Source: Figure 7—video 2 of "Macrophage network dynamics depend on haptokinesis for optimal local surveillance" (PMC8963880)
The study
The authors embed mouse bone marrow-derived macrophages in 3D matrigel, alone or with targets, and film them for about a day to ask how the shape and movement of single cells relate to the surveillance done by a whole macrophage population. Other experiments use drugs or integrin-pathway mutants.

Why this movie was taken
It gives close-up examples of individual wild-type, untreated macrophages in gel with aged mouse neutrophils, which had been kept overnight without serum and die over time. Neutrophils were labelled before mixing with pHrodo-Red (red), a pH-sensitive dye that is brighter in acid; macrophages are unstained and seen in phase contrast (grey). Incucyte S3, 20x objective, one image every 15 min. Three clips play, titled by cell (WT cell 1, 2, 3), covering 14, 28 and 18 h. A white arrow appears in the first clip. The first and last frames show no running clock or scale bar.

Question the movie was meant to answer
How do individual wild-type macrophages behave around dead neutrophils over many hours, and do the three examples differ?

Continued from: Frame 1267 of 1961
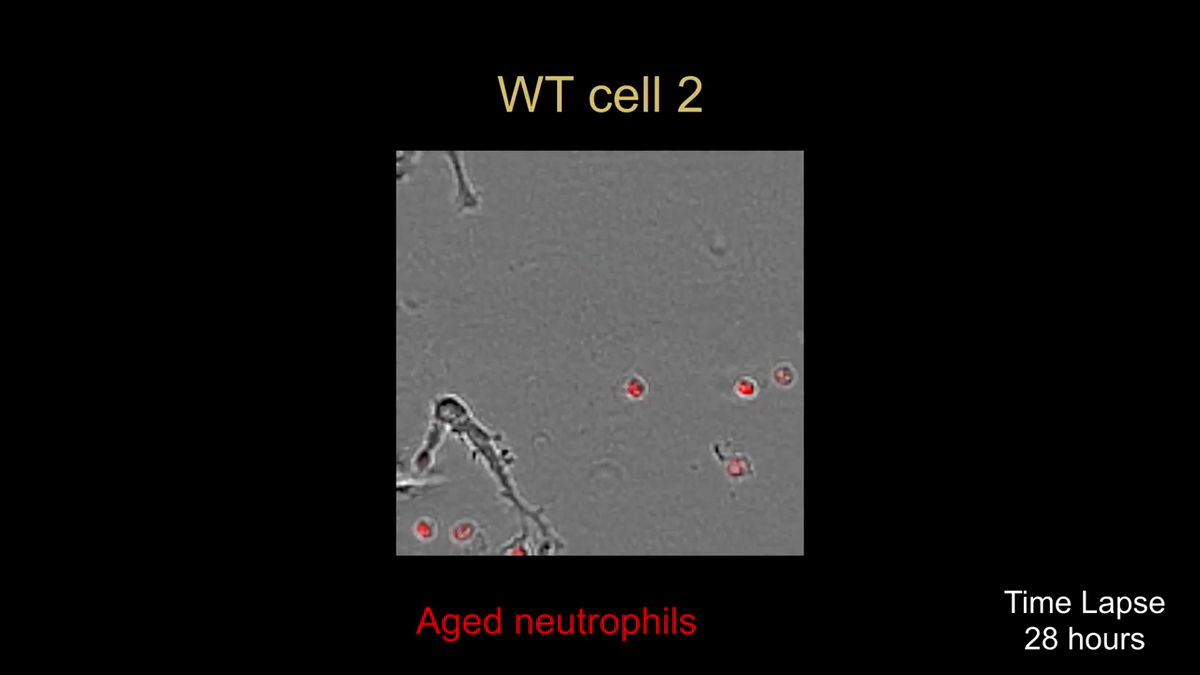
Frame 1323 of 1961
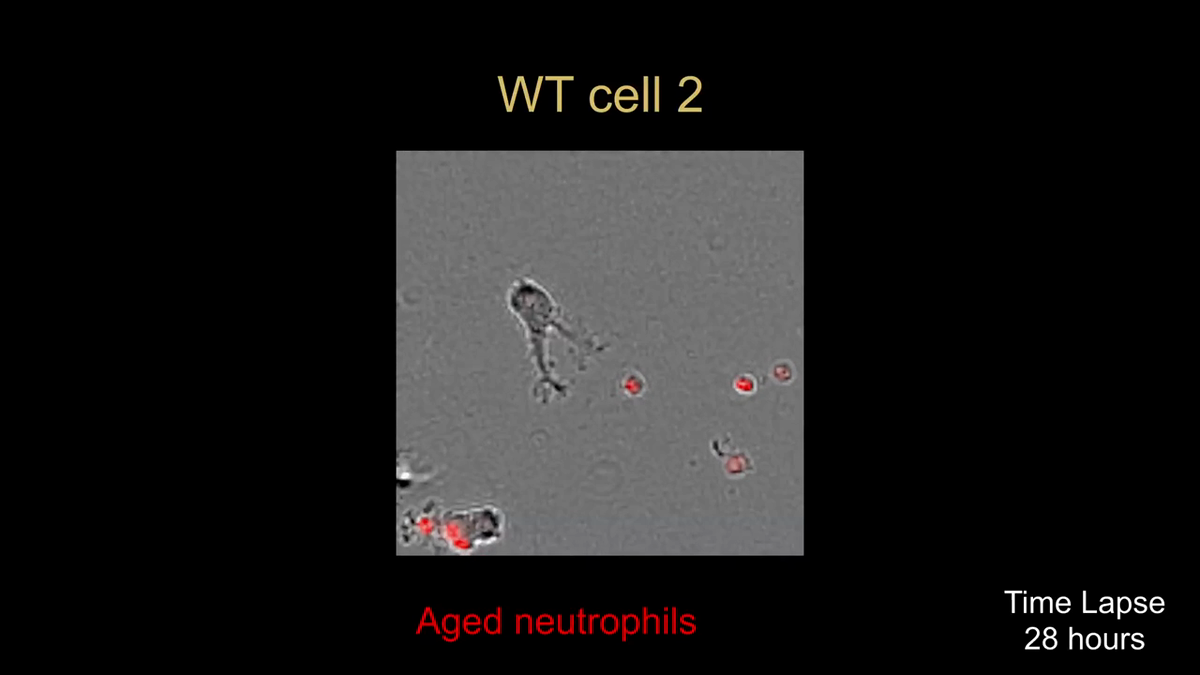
The lower macrophage turns its probing contact into a meal, then feeds in series. It withdraws its opposite arm and shortens onto the forked process while the neutrophil at the edge is drawn inward. The corpse's movement with the cell, toward its body, is strong evidence of capture, probably by an actin-built cup and contractile retraction. The macrophage then shifts sideways onto the next corpse, which loses its separate outline as pHrodo-positive cargo becomes larger and lobed, fitting a second uptake. Fine processes finally touch a third, whose enclosure is unproven.

A second macrophage crawls in from the upper edge with a rounded rear and branched front. Its ragged fan resolves into two forked arms, one extending close to the central neutrophil without visible contact. Faint signal in its body suggests an earlier meal.

The uncontacted neutrophils stay put, so reach still limits clearance here. The unchanged final stretch is probably another held image, leaving several corpses uneaten after 28 hours.

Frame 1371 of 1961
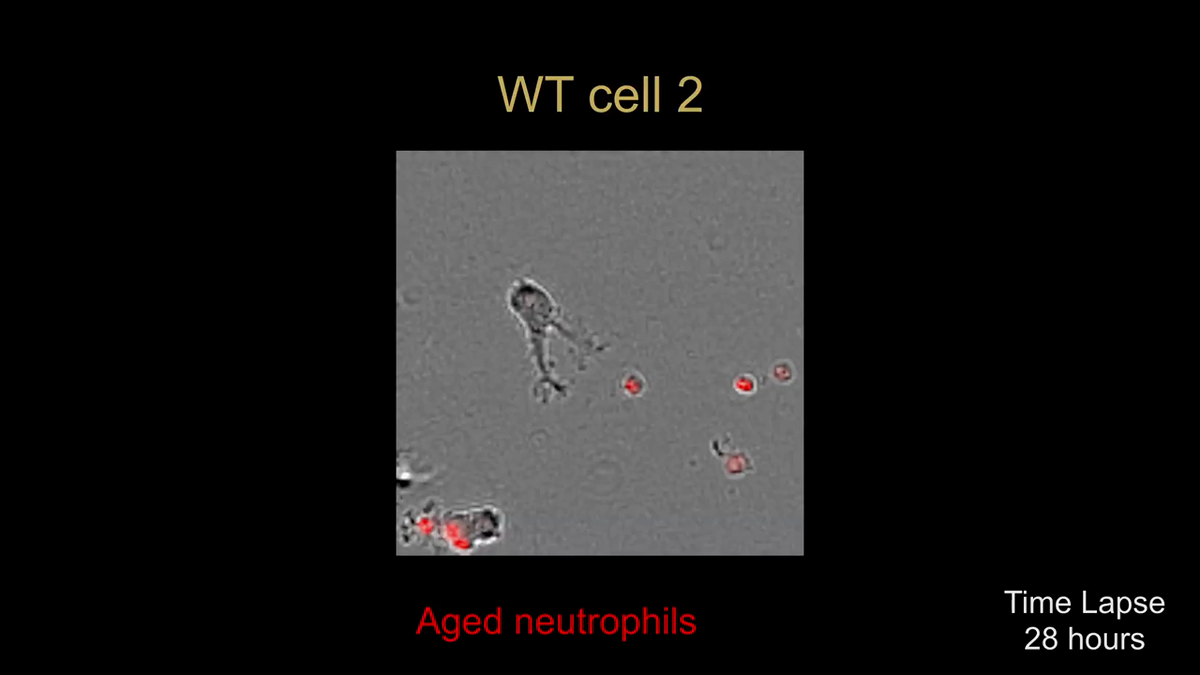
The macrophages and neutrophils do not visibly change: the forked arms of the upper cell, the lobed cargo of the lower one and every free corpse stay exactly as they were. This supports the reading that the 28-hour image is being held, and the slight loss of brightness affects the lettering too, so it is the start of an editing fade rather than pHrodo loss.

The endpoint shows two wild-type macrophages in different states within one neighbourhood. The lower one is compact and carries bright cargo among corpses, while the upper one is extended, with only faint signal, and its arms stop short of the central neutrophil. Four pHrodo-positive corpses remain apart from both bodies, so clearance here is incomplete even after twice the first clip's duration. Starting corpse and macrophage numbers differ, however, so this does not show that these cells are poorer eaters.

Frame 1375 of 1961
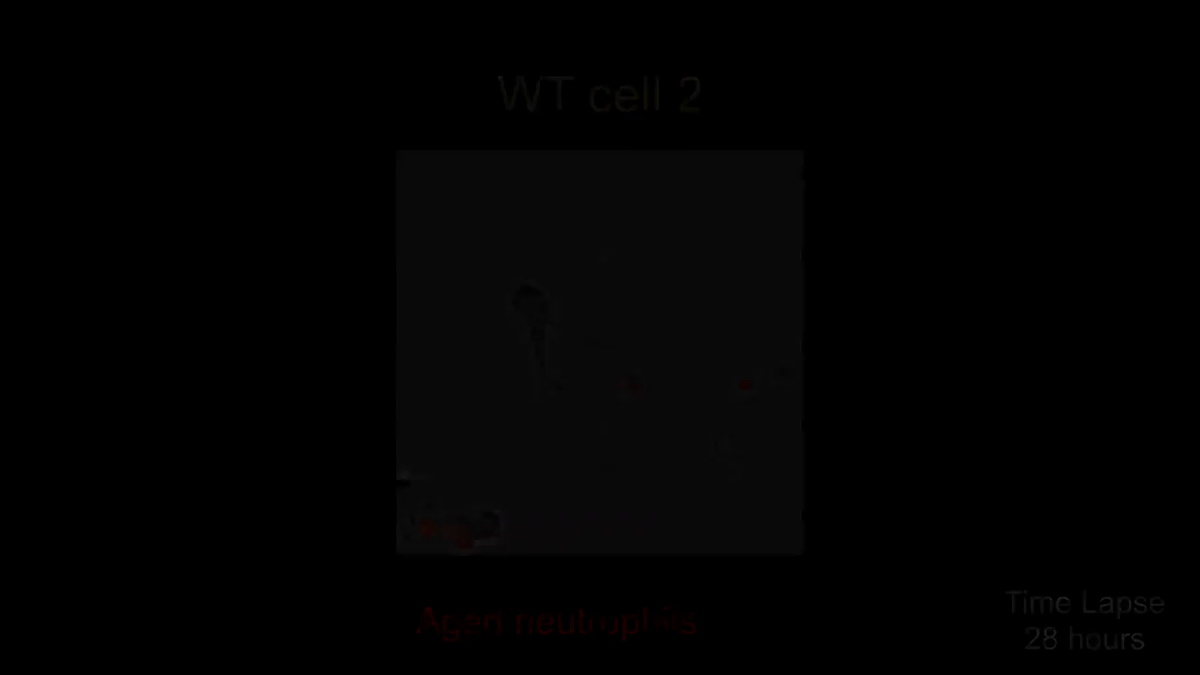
The macrophages and neutrophils do nothing new: both macrophages and all the free corpses hold their places while the picture and lettering fade together, so the falling pHrodo signal is again an editing effect, and the second example ends here.

Taken together, the two clips share a core behaviour: wild-type macrophages send out long processes, draw corpses in along them, move their bodies between corpses and eat repeatedly. Both arrowed cells also left some corpses they had touched, so selective uptake is not peculiar to the second neighbourhood. They differ in how they search. The first arrowed cell was mostly a compact spindle that crawled onto its meals, whereas the second often held several long, branched arms and hauled corpses in from a distance. That could reflect spacing of the corpses, local gel structure or the macrophages themselves, and these images cannot separate them. The second arrowed cell probably fed throughout, since it can be followed between successive images, although it partly left the view more than once. Its record is therefore a probable rather than certain history of one cell.

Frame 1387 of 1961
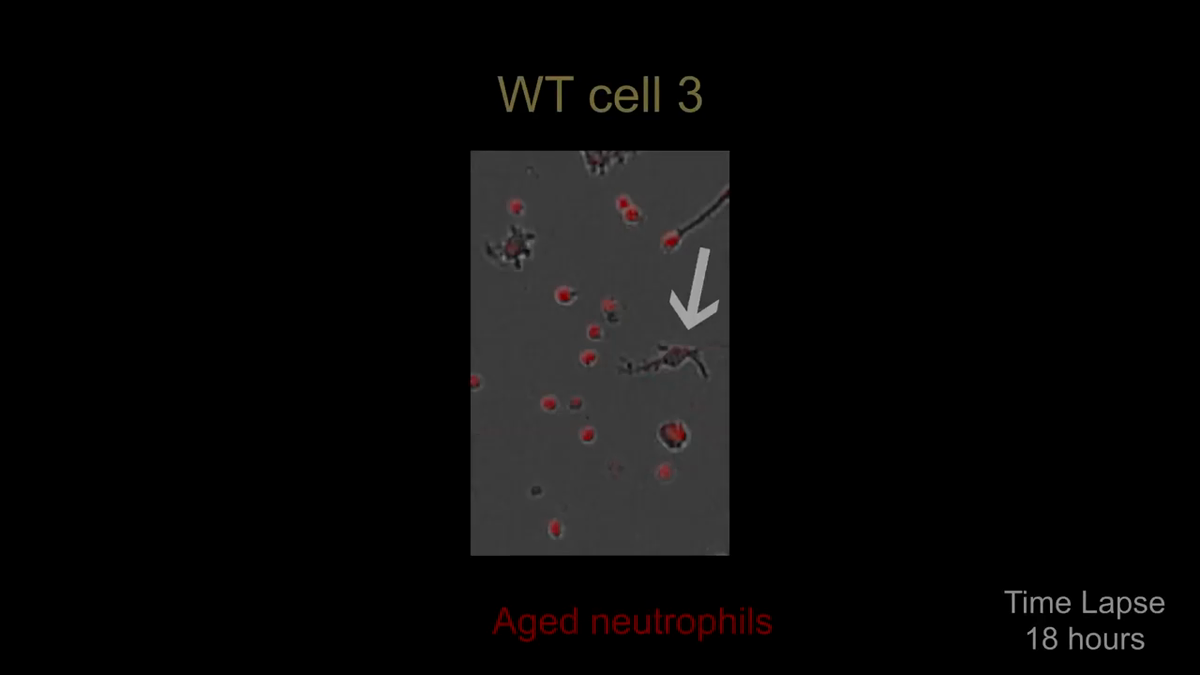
The third example opens with macrophages in several functional states side by side: searching, reaching and apparently already fed. This is a new neighbourhood, so none of these differences is a change from the last clip. The arrowed macrophage is elongated, with one branched process directed toward the central scatter of neutrophils and a curved one on the opposite side. It looks partly polarised, though one moment cannot show which end leads. The faint pHrodo signal spread through its body probably marks earlier, partly digested cargo.

Below it, a large round cell holds bright pHrodo-positive material off-centre, fitting a macrophage rounded around a meal. Another macrophage, mostly out of view, touches a neutrophil with the tip of a long, thin process, but capture is not shown. A compact, many-armed macrophage beside another corpse seems to be sampling several directions.

About a dozen neutrophils remain free, most beyond current reach, so this clip can again test whether contact leads to uptake.

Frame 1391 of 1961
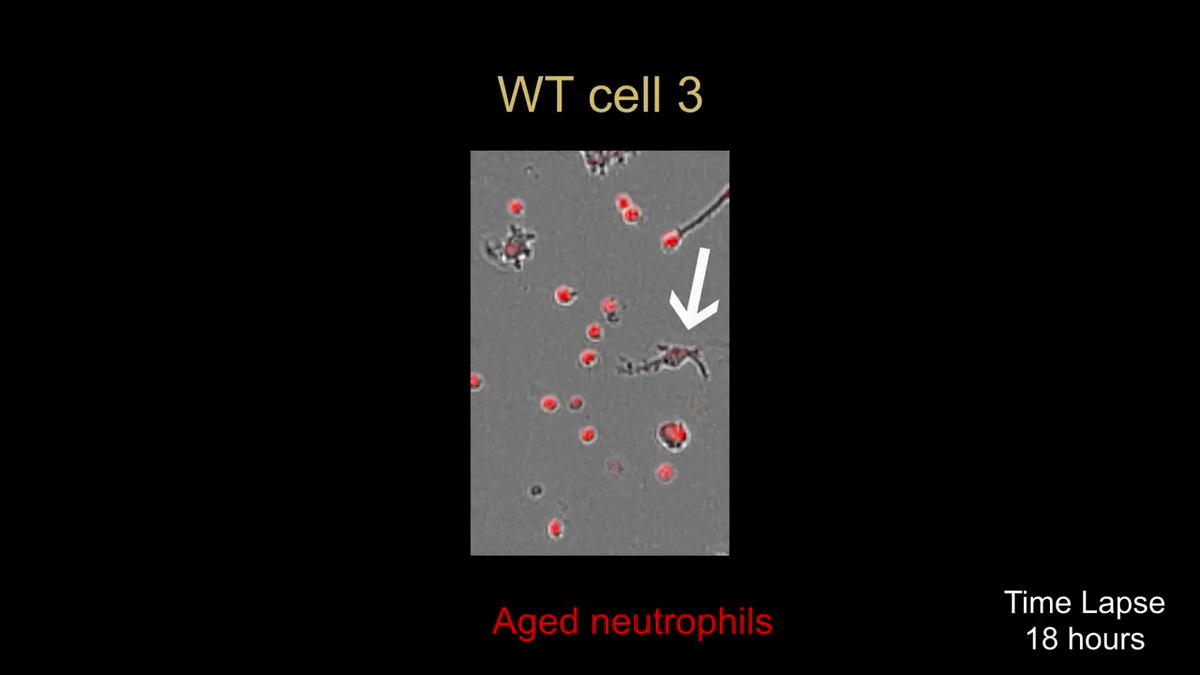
The macrophages and neutrophils have not yet changed: every process, cargo body and free corpse keeps its place while the picture fades in, so the rise in pHrodo signal is an editing effect, not phagosome acidification.

At full brightness the starting state is clearer. The arrowed macrophage holds only faint signal in its body, fitting a small or largely digested meal, and its branched process stops short of the nearest central neutrophil. The compact, many-armed macrophage also has faint signal at its centre, so it too has probably fed already. The long process from the mostly hidden macrophage meets its neutrophil end-on with no visible cup, so this is contact rather than proven capture.

The corpses differ as well. One central neutrophil has dark, lumpy material attached, perhaps apoptotic blebs, and another is a faint, ragged remnant, probably a corpse breaking down. Such differences could affect which ones are eaten.

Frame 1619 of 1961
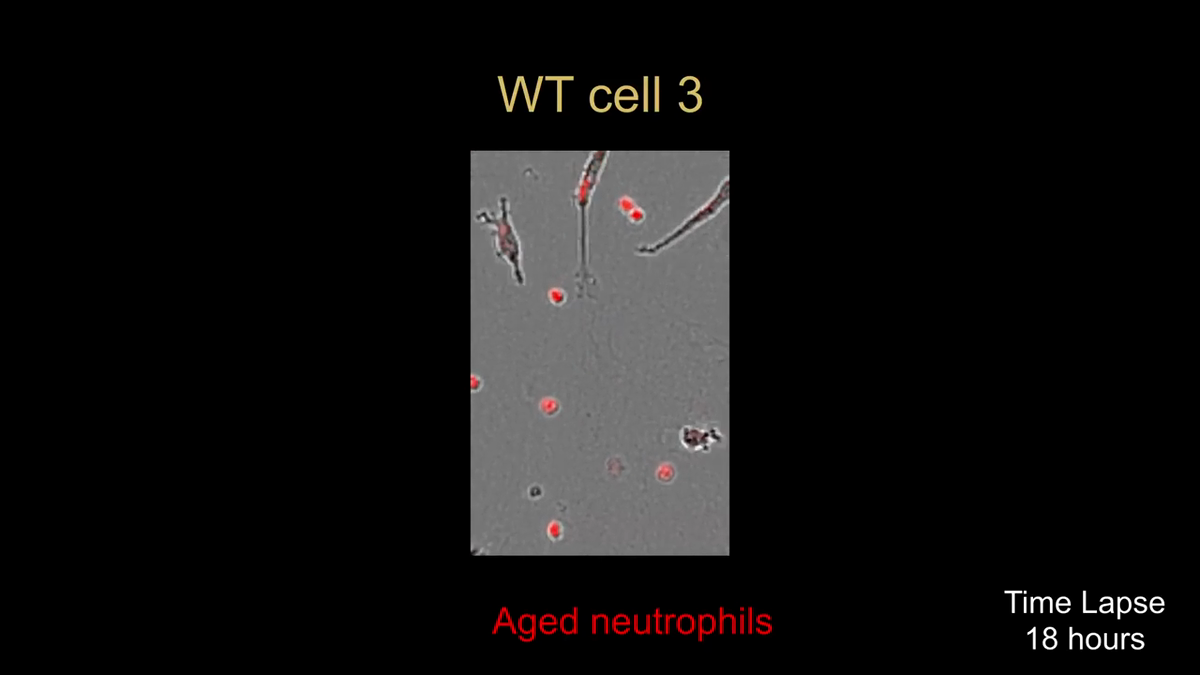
The arrowed macrophage feeds in series and then leaves still loaded, combining reach with whole-body migration. Its process touches the lowest of the three central neutrophils, and a pHrodo-positive streak soon lies along the process, perhaps cargo being drawn inward. The body then moves onto the group, and by about two hours all three corpses are replaced by lobed bright cargo inside it, including the one with bleb-like material. It shifts onto a dim neighbour, which is gone by the next images, then stretches into a spindle and reaches back to a distant neutrophil. That corpse moves with the process tip into the cell's rear as the cell travels the other way, clear evidence of capture by retraction.

The cargo lines up along the elongated body, fitting phagosomes squeezed into a narrow migrating cell. The cell passes close to another bright neutrophil without taking it, so selective or missed uptake recurs. Its smooth trailing process has now sprouted frayed branches at the tip, which suggests that the rear may be becoming a new front.

Clearance is shared. The mostly hidden macrophage draws the neutrophil it was touching along its process and out of view within half an hour. The many-armed macrophage gains bright cargo as its neighbour vanishes, then dims and elongates. The round fed cell also dims, regrows protrusions and shifts, supporting its identity as a macrophage.

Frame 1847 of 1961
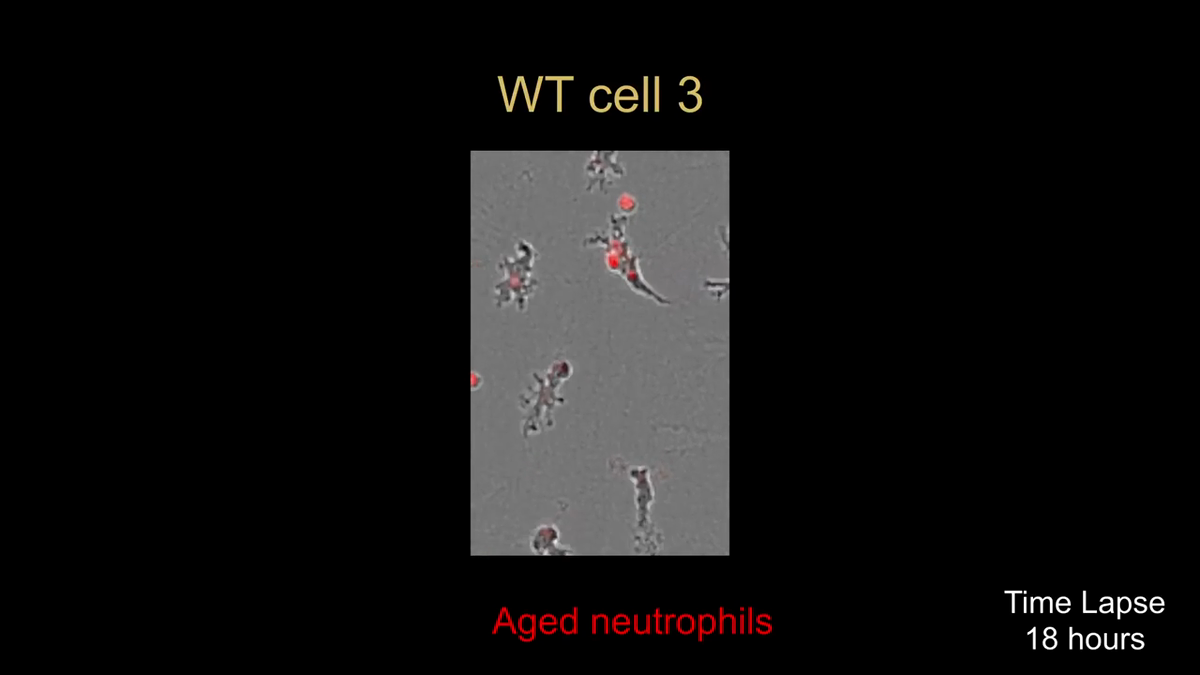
The arrowed macrophage reverses direction, feeds on the way back, and eats a neutrophil it had passed twice, showing that an early pass is not a permanent refusal. Its body follows the frayed process, so its former rear has become the front. It passes the bright neutrophil again and takes the next corpse beyond it. It then turns back and cups the bypassed one some five hours or more after first passing it, and both now form bright, round cargo inside it. What changed is not visible; ripening "eat-me" signals or a better-placed contact are guesses.

Still loaded, it probes toward the remaining lower corpses, then reverses without taking the nearest and crawls to the upper pair. There it cups one member and draws it into its body, while its branched front nears the other, whose capture is unproven. These reversals along a similar path could reflect local cues or an easier track in gel it has already remodelled.

Other macrophages share the clearance. One covers a bright neutrophil and carries bright signal as only faint residue stays behind, and the lowest bright corpse leaves with another macrophage. A third seizes a nearly unlabelled round cell at the tip of a process, and it is soon gone. The uncontacted corpse at the edge persists.

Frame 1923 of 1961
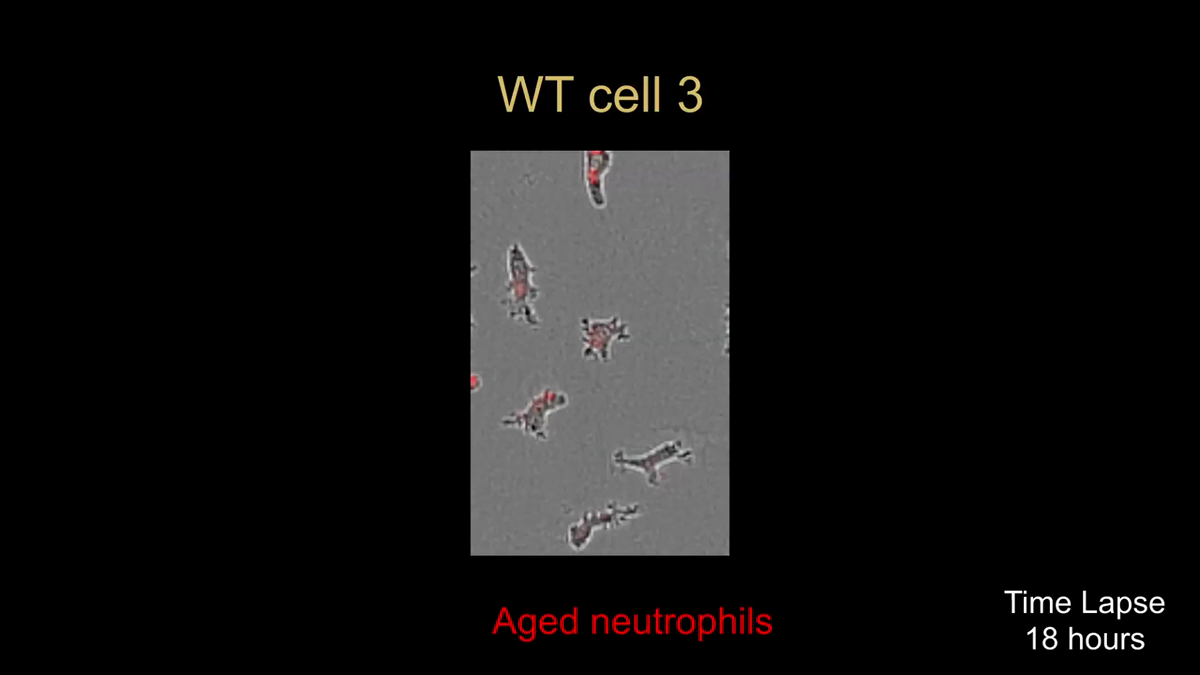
The arrowed macrophage loses its last nearby target to a neighbour, so the capture I left unproven was probably made by another cell. A macrophage comes down from the upper edge and joins the bright neutrophil, while the arrowed cell, its own two cargo bodies still inside, lengthens its opposite process away from it. The two macrophages then overlap and part. The one with two cargo bodies probably leaves upward as a smooth spindle, while a cargo-bearing cell moves down, consistent with the corpse travelling inside its new owner. Cargo exchange during the overlap cannot be excluded.

Loaded macrophages thus keep migrating, and the others keep switching between star-shaped and elongated forms with few corpses left to find, so searching does not depend on a visible target. The downward-moving cell's signal becomes smaller spots, fitting digestion, although crossings blur identity.

Only the neutrophil at the edge clearly remains free, still uneaten despite a macrophage nearby. The unchanged final stretch is probably another held image.

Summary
Wild-type macrophages clear dying neutrophils by combining long protrusions with whole-body migration. Uncontacted corpses mostly stay put, so clearance depends largely on macrophage reach. The cells seize corpses with process tips and pull them in, sometimes several corpse diameters in 15 min, or crawl onto them, then resume searching still loaded.

In clip 1 (14 h, frames 103–567), the arrowed spindle-shaped cell takes about a dozen corpses and its neighbours several more, leaving two bright free ones. In clip 2 (28 h, frames 579–1375), a branched macrophage probably takes a dozen or more, mostly by retraction, but also abandons corpses it has touched or moved; four remain clearly free. In clip 3 (18 h, frames 1387–1923), the arrowed cell takes about eight, including a central group of three and later a neutrophil it had passed twice, and neighbours share the clearance. Only one edge corpse clearly remains. Dim neutrophils often brighten about threefold on capture, fitting acidification, and cargo commonly fades within one to two and a half hours while cells persist, fitting digestion, although focus and cell crossings limit certainty. Times come from clip durations and the 15 min interval; no running clock was shown.

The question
Partly answered. Over many hours, individual wild-type macrophages repeatedly search, contact, eat and move on, switching between spindle, branched and rounded forms, with a meal roughly every one to two hours. The three examples share this cycle. Repeated uptake appears at frames 161–477, 661–1297 and 1457–1829.

They differ in style: crawling onto meals as a compact spindle in clip 1, hauling corpses in along several branched arms in clip 2, and serial feeding with reversals in clip 3. Contact without uptake occurs in all three. Clearance is nearly complete in clips 1 and 3, less so in clip 2. Three selected cells, unequal durations and different surroundings prevent ranking them or attributing the differences to the macrophages.

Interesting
1. Contact does not guarantee uptake. Macrophages touch, lie against or even drag some corpses, then leave (401–437, 829–865), yet corpses passed or touched earlier can be eaten later (161–201, 1537–1705). "Eat-me" signals may mature, or contact may be too brief. Moderately sure, because depth is hidden. Test with live annexin V imaging in 3D and phosphatidylserine blockade.

2. Loaded macrophages keep migrating and reshaping, even with few corpses left (1847–1923). Digestion and searching may therefore run in parallel, without needing a nearby target. Fairly sure of the behaviour, unsure of the cause. Test by tracking membrane- and lysosome-labelled cells, comparing speed with cargo load and with corpse-free gel.

3. pHrodo marks a brief window, not a running total. Many neutrophils are already positive while free, captured dim ones brighten (365–377, 765–769, 961–969), and cargo fades within hours, so signal at one moment both overstates and understates uptake. Other work also finds pHrodo falling by 6 h, probably through digestion (PMC11024195). Some free corpses shrink unaided, but wholesale loss needs macrophage reach: in the companion gel with poorly moving β1 integrin-deficient macrophages, bright bodies stay near 58 over 23 h, against 58 to 11 with wild-type cells; that count does not separate eaten from free bodies. Fairly sure. Test with macrophage-free gels and a pH-insensitive second dye.

